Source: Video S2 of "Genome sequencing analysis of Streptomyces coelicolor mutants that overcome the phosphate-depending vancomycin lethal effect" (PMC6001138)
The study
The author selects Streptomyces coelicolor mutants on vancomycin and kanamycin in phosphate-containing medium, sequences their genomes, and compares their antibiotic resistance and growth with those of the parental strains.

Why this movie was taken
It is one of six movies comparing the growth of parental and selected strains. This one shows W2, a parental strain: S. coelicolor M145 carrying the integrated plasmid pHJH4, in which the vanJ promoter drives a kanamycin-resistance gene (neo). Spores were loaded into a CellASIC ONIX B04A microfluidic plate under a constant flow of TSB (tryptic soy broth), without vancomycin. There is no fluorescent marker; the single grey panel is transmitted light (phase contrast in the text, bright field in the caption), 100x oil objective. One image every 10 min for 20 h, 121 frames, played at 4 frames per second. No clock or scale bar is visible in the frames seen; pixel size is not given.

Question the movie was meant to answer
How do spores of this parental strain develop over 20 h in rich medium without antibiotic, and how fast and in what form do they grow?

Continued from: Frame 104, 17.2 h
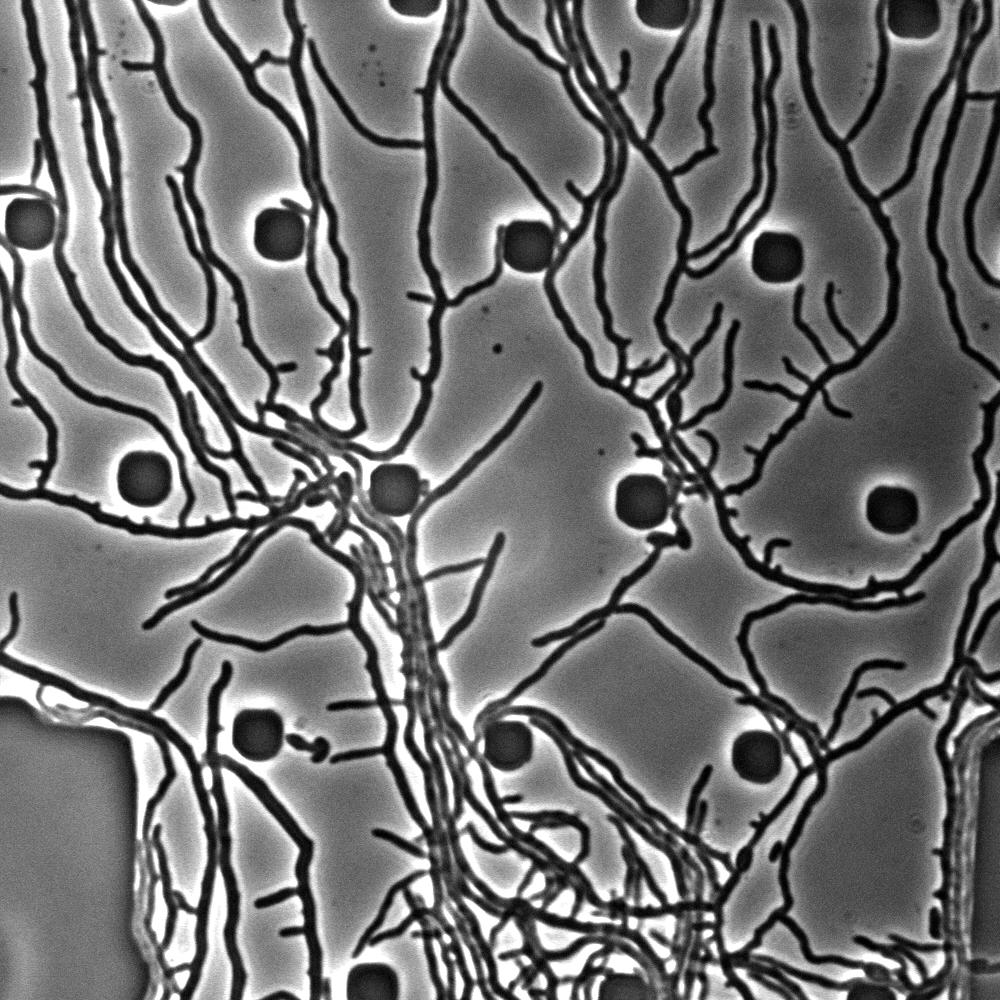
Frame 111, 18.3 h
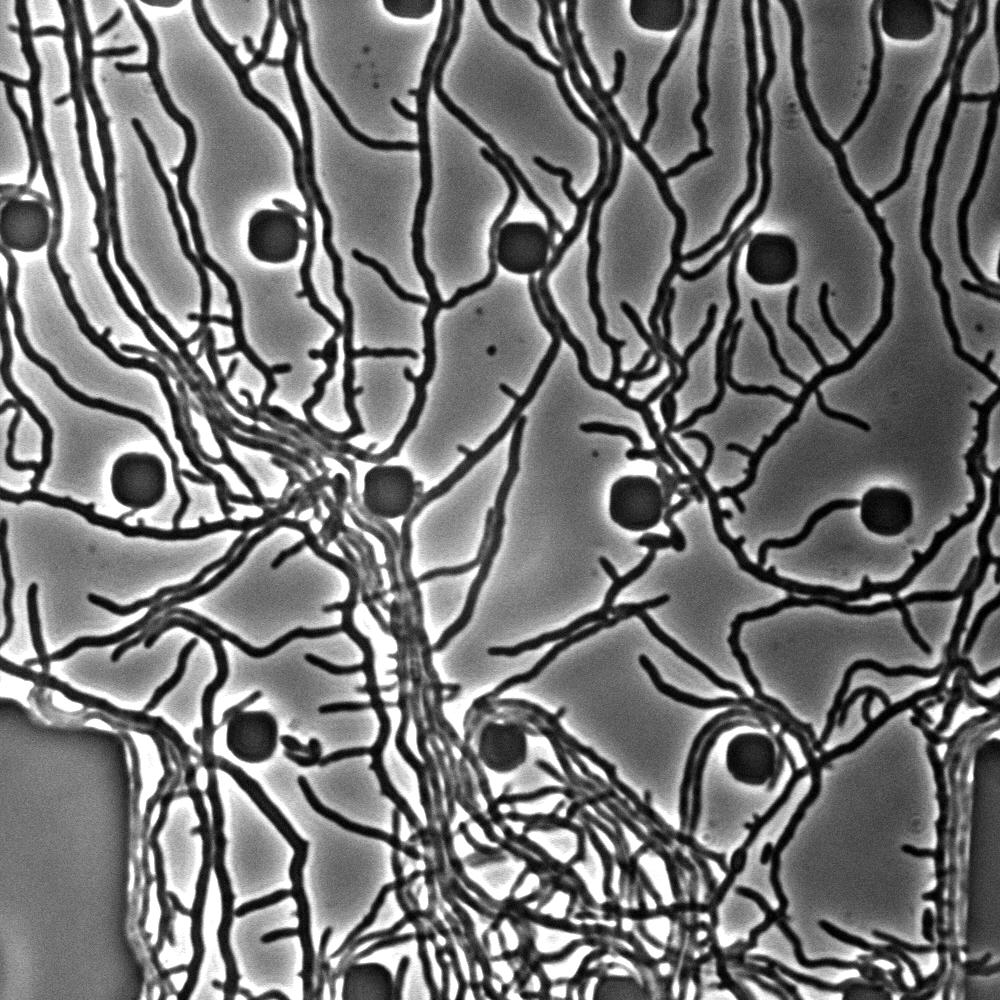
The mycelium is closing its remaining gaps, and tips increasingly meet other hyphae rather than open medium. Many turn and follow them: bundle hyphae pass the central pillar and stack along older left-hypha branches, while one bundle side branch meets its neighbour near 17.3 h and then runs along it. An upward-growing hypha near the lower-left pillar turns along the left-hand strands from about 17.7 h. Physical guidance probably explains this, since a stiff tip deflects on contact; fusion still cannot be judged.

The central leader reaches the hyphae below the upper pillar at about 17.7 h and turns along them, already budding behind its tip, continuing the pattern of branching in older wall.

Outgrowth remains individual. On the right curved hypha, a branch that budded only at about 16.2 h reaches a pillar, while the older stub right beside it stays short. Among the comb branches on the hypha above, a third, younger one elongates while its two older neighbours do not advance. Age and neighbourhood therefore do not decide which site grows, which fits control at each tip. The lower-left pillar germling is not blocked: its tube adds about another spore length, but folds back beside its own spore. Why it curls is unclear; uneven wall insertion around the tip is one possibility.

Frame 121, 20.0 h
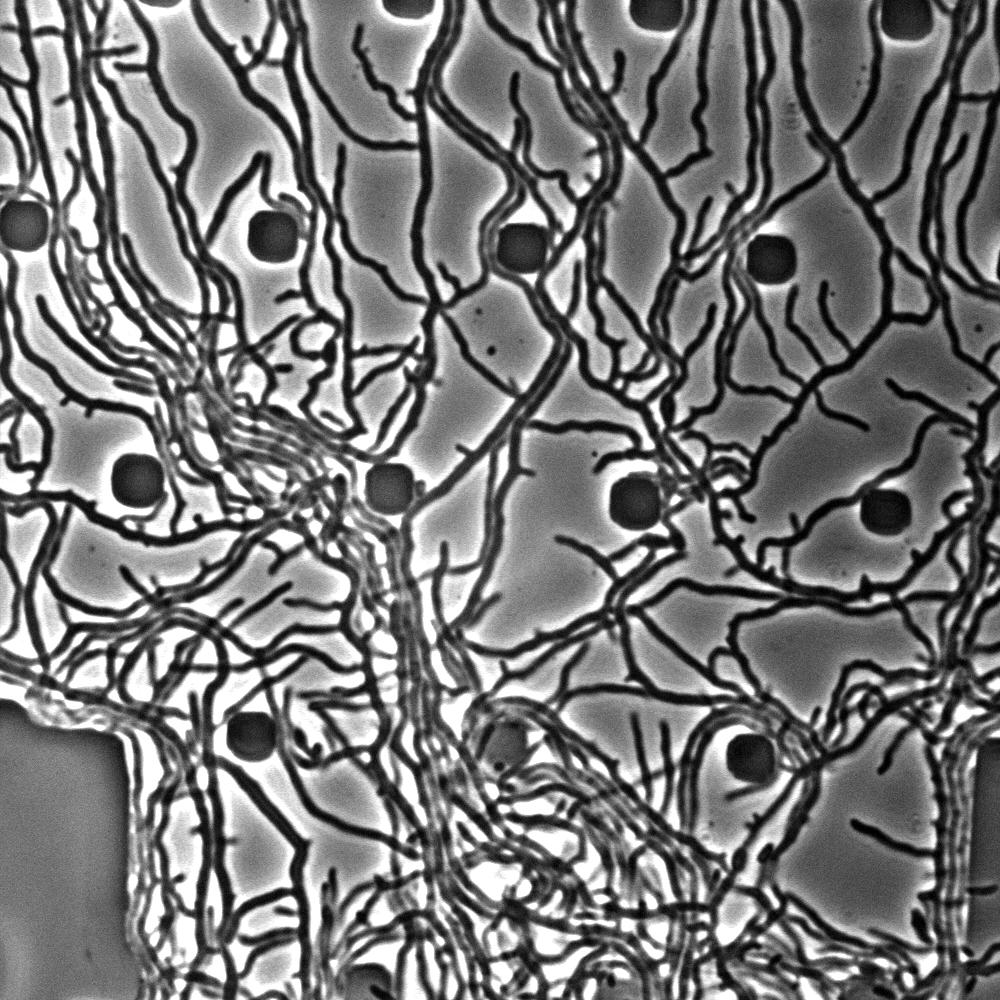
The colony ends the movie as a vegetative mycelium still adding wall at many tips, and its last open spaces are being subdivided by branches. Growth is quick between the left hypha and the chamber wall: a hypha rising from beside the wall reaches the left hypha by about 19.2 h, and a neighbouring branch meets it, then runs alongside. Branches on the right also bridge gaps between strands. Contact again mostly redirects tips; whether any junction is a fusion cannot be judged.

Individual tip control persists. The two older comb branches below the upper-right pillar stay stalled, one of them in open medium, although a younger neighbour grew past them to the pillar. The lower-left pillar germling is turned bodily as other hyphae push past it, still hooked, and its own tip is lost among them. One lower-central pillar looks paler, perhaps because hyphae are wedging above or beneath it.

Over 20 h, staggered germination gave way to expansion by branching, with no visible fragmentation or sporulation and no sign of general arrest. Hyphae from outside the view contributed, so the final mass cannot be credited to the visible spores alone.

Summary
*Streptomyces coelicolor* W2 spreads by adding wall at hyphal tips, and it gains mass by creating more tips. In other work, DivIVA-based complexes direct both processes (PMC3297577); no marker shows them here. Spores leave dormancy unevenly: one already carries a short germ tube at 0 h, two more have tubes by about 1.2 h, and others follow from about 3.5 to 12 h, some after hours of visible swelling, while a few remain inert. By 5 h the three earliest germlings have tubes several spore lengths long. The first side branches appear at about 7 h, well behind the advancing tip, and most long hyphae are branching between 10 and 15 h. Individual tips speed up, stall or resume independently. From about 15 h, bundles entering from outside the view and new side branches fill the spaces, and tips meeting pillars or hyphae usually turn along them. By 20 h a dense vegetative network is still growing, with no visible fragmentation or sporulation.

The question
The movie answers the question of form clearly and that of speed in relative terms. W2 passes from spores (0 h) through unbranched germlings (5 h) and branched hyphae (12.5 h) to a dense mycelium (17.2 and 20 h), so it grows vigorously in TSB without antibiotic. The left leading tip reaches about three and a half initial spore lengths per hour near 6 h, and visible hyphal length doubles roughly every 2.2 h between 7 and 14 h. That doubling is approximate, because leading tips leave the view and outside hyphae enter after about 10 h; absolute rates need a pixel size. In the companion W1 movie, visible length doubles at a similar pace but starts about two hours later. With few founders per field, this cannot show a strain difference, and no selected strain appears here.

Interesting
First, the plumpest spores germinated earliest, and two that swelled steadily germinated next, while spores of constant outline lagged or stayed inert. Swelling probably marks commitment to germinate. Confidence is moderate, given about fifteen spores. Measuring outline growth and lag in hundreds of spores, with a viability stain, would test this.

Second, some branches stall, even in open medium, while neighbours grow. At least two stalled tips resumed after hours, a germ tube and one side branch, but new growth beside stubs came mostly from fresh buds, with the old stubs staying short. Tips may gain or lose growth competence individually. The stalling is clear, its cause a guess. DivIVA-EGFP with a fluorescent D-amino acid wall label could show whether stalled tips lose their polarisome or only precursor supply.

Third, tips follow pillars and hyphae, forming bundles, and one late germling coils beside its own spore. Mechanical deflection probably explains the following, though flow or adhesion could help; fusion cannot be judged. Reversing flow, varying pillar geometry and mixing strains with different cytoplasmic fluorophores would separate these possibilities.

